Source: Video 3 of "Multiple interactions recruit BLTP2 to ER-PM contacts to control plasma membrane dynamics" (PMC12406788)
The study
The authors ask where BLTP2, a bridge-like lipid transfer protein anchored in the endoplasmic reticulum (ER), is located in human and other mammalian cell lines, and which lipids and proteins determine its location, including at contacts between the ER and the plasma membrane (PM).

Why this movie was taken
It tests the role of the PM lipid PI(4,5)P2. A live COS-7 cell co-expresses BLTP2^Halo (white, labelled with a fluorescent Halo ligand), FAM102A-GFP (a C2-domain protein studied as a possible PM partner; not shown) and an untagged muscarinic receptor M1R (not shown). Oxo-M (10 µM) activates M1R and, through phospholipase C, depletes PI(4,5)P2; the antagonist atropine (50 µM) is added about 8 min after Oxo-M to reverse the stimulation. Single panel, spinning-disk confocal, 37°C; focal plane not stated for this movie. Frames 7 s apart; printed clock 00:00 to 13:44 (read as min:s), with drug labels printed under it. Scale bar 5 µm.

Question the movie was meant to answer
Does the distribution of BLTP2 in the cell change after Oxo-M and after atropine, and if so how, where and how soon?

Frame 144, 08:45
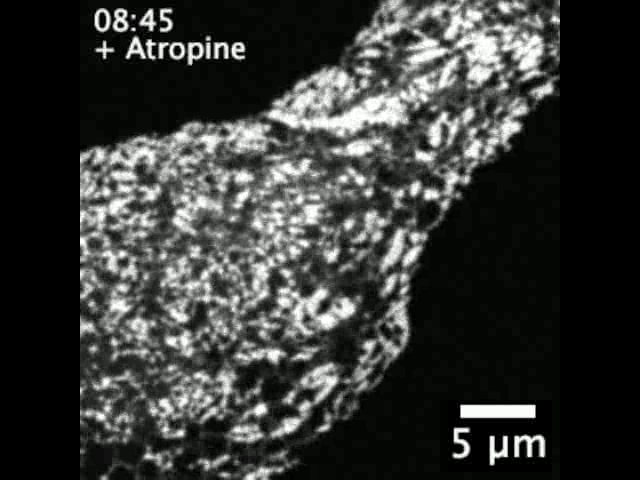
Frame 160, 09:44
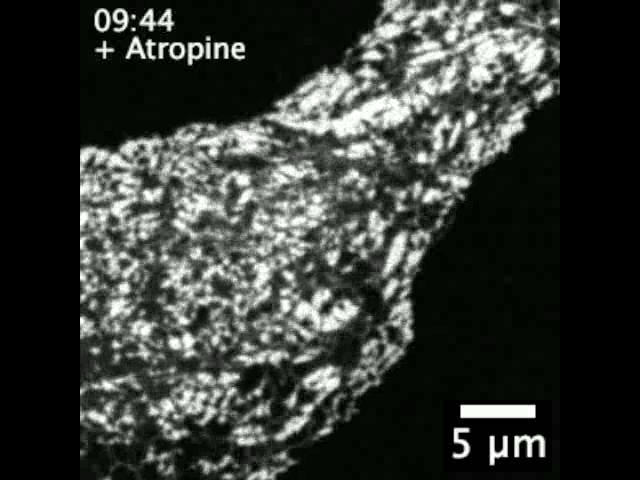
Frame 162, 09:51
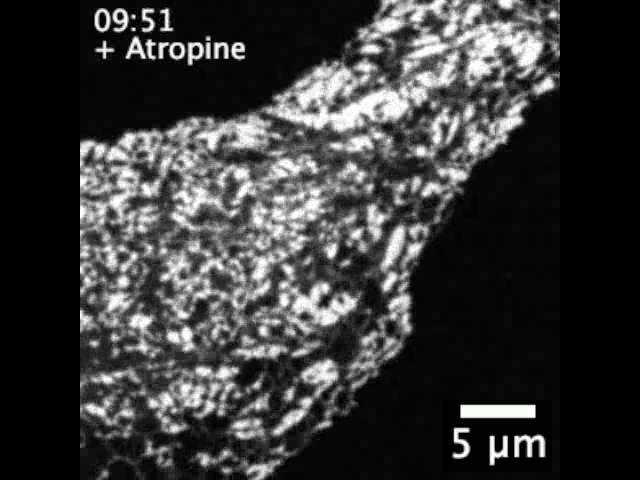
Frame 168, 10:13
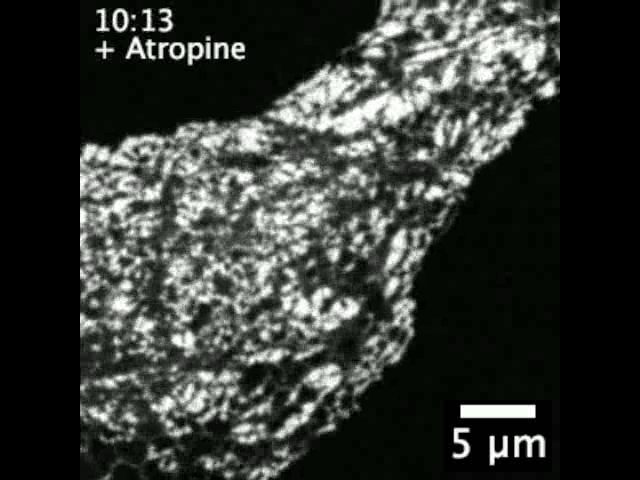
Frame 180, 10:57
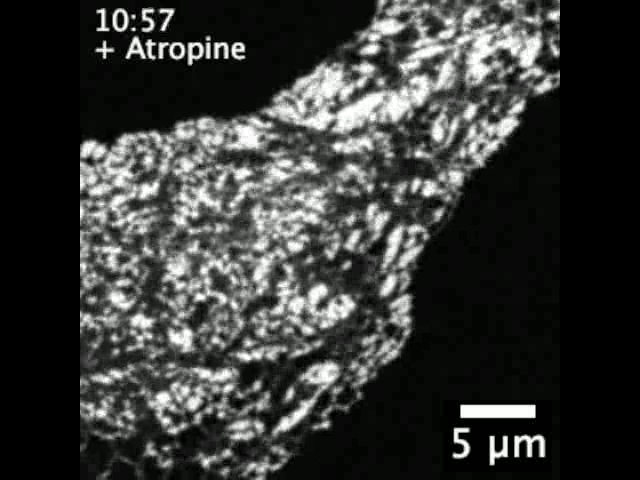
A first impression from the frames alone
Recovery spreads into new territory as many small patches, like nucleation without coarsening. Seen: after atropine the body fills with closely packed small patches and streaks, including parts that held little BLTP2 at rest, while the broad plaques are not rebuilt in their original solid form. Inference: a near-uniform return of PI(4,5)P2 would nucleate many contacts at once, which then share a limited pool of BLTP2, partner or cortical ER. The baseline plaques could be the product of long coarsening. Late exchange between patches, with some dispersing, would fit slow coarsening. This goes beyond incomplete recovery: the system returns to a different arrangement with similar small-scale contrast.

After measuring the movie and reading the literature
Contacts regrow as specks; sister cell rebuilds plaques
In one of two filmed cells the ER's contacts with the cell surface came back finer-grained and stayed so for five minutes, but in the other the small patches filled in to solid plaques, so lack of enlargement is not a general rule, and the apparent spread into new areas is mostly patches trading places.

BLTP2 anchors the ER to the cell surface with FAM102 adaptors that bind PI(4,5)P2. The first reader saw contacts return after atropine as many small patches, in areas once empty, without the old plaques, and inferred nucleation without coarsening.

Limits first. There are two cells, one per adaptor. No lipid, adaptor, ER or membrane channel is shown and no long untreated control exists, so nucleation, a limited pool and ordinary turnover cannot be tested directly.

In the Video 3 cell, the finer texture is real. At three brightness cuts, less of the bright area is broad than at baseline (for example 0.38 falling to 0.27), and this hardly changes from frame 144 onward. Body bright area rises from 0.32 to about 0.45, then 0.39. Against the reading, patch width within the body is about as at baseline, the right edge ends more solid, and blob counts inside the old footprint do not rise.

The spread into new territory is mostly not supported. Dim tiles brighten, but an equal number of tiles dim by a matching amount, and overall unevenness hardly changes. The pattern alters as much between frames 144 and 226 (r 0.75) as between baseline and 144 (r 0.72). Exchange and cell movement can account for most of this; the net gain in the body is real but a focus contribution remains possible.

Video 4, same protocol with FAM102B, is the useful comparison. Small dots appear, enlarge and join into plaques. Area climbs from 0.09 to 0.37, passing the baseline 0.29, and patch width rises at all three matched cuts (0.43 to 0.60 at the middle one). 'Without coarsening' therefore fails in one of two cells, and the proposed hour-long wait is unnecessary there. But simple merging is not proved: blob peaks stay about level, the count does not fall at the highest threshold, and matched-area counts stop falling after frame 150. Growth with gap-filling describes it better than exchange at constant total.

Both cells keep spatial memory through Oxo-M, so surviving contacts or ER architecture may guide regrowth. Video 3 also dispersed less, which could explain its finer plateau, but adaptor, expression and cell-to-cell variation are equally open.

The paper reports disruption and re-establishment, with stills in Fig. 5 G-H; its Discussion does not address regrowth mode. GRAMD2a shows the same reversible tethering by intensity, and store-operated entry enlarges ER-PM junctions. What remains is a description of patch geometry from two cells: a new case of known behaviour.

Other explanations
1. Patch exchange plus cell movement explains the 'new territory' part (0.5): tile gain and loss are symmetric, and 144-226 changes as much as 1-144; image drift is 7-10 px. Against: net body area rises 20-40%, and 1-226 correlation (0.61) is below 144-226 (0.75).
2. Surviving contacts or ER architecture template the regrowth, so no fresh nucleation (0.35): frame 69 predicts 144 (0.74) as well as frame 1 does (0.72) in Video 3, and streaks persist in Oxo-M. In Video 4 even the dispersed frame 80 correlates with 130 (0.65, null 0.19), though less than frame 1 does (0.75).
3. Ostwald-type coarsening of a limited pool at constant area (0.1): small patches are lost more than large (Video 4, 9 of 41 vs 0 of 18; Video 3, 32 of 72 vs 1 of 34; baseline control 8 of 99 vs 0 of 37). Against: Video 4 area grows throughout, Video 3 size does not rise; small losses near threshold may be detection flicker.
4. Focus or basal-plane shift (0.2 as contributor): body brightens and edge fades in Video 3; mean 83 to 106. Figure says basal surface. Cannot be excluded.
5. Threshold or display artefact (0.05 for the finer texture): scale-free measures agree.
6. FAM102A versus FAM102B difference: untestable at 1 cell each.

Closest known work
Nearest: PMC5823543 (GRAMD2a, opened at matching passages): M1R/Oxo-M removes a PI(4,5)P2-dependent ER-PM tether and washout restores it; same reversible loss and return. Differs: intensity only in passages read, no patch geometry. What is left as new is the geometry of return (small patches, then enlargement in 1 of 2 cells).
PMC12406788 (source, opened) and PMC11839039 (preprint, opened): same experiment, return reported, mode not described.
PMC5069484 (opened at matching passages): ER-PM junctions increase in number and size after store-operated Ca2+ entry; same kind of growth, different trigger.
PMC10445746 (opened at matching passages): tubbyCT at PI(4,5)P2/E-Syt3 patches; no regrowth mode in passages read.
PMC13523554: search opening only.

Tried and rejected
Largest-component area was unusable in Video 3 (patches percolate) and does not rise consistently at matched area in Video 4 (4171 at 130, 3882 at 220). Frame-wise Otsu under Oxo-M segments reticular ER. Zero-shift correlation (0.10-0.19) reflects movement; a local shift search with mismatched-tile null replaced it. LoG peak counts do not show fewer patches in Video 4 and are kept as evidence against simple merging. First morphology script returned nothing and was rerun. An early claim that Video 4's falling count alone proves coalescence was dropped after a check. Searches found no report of this regrowth mode, in open titles and abstracts only.

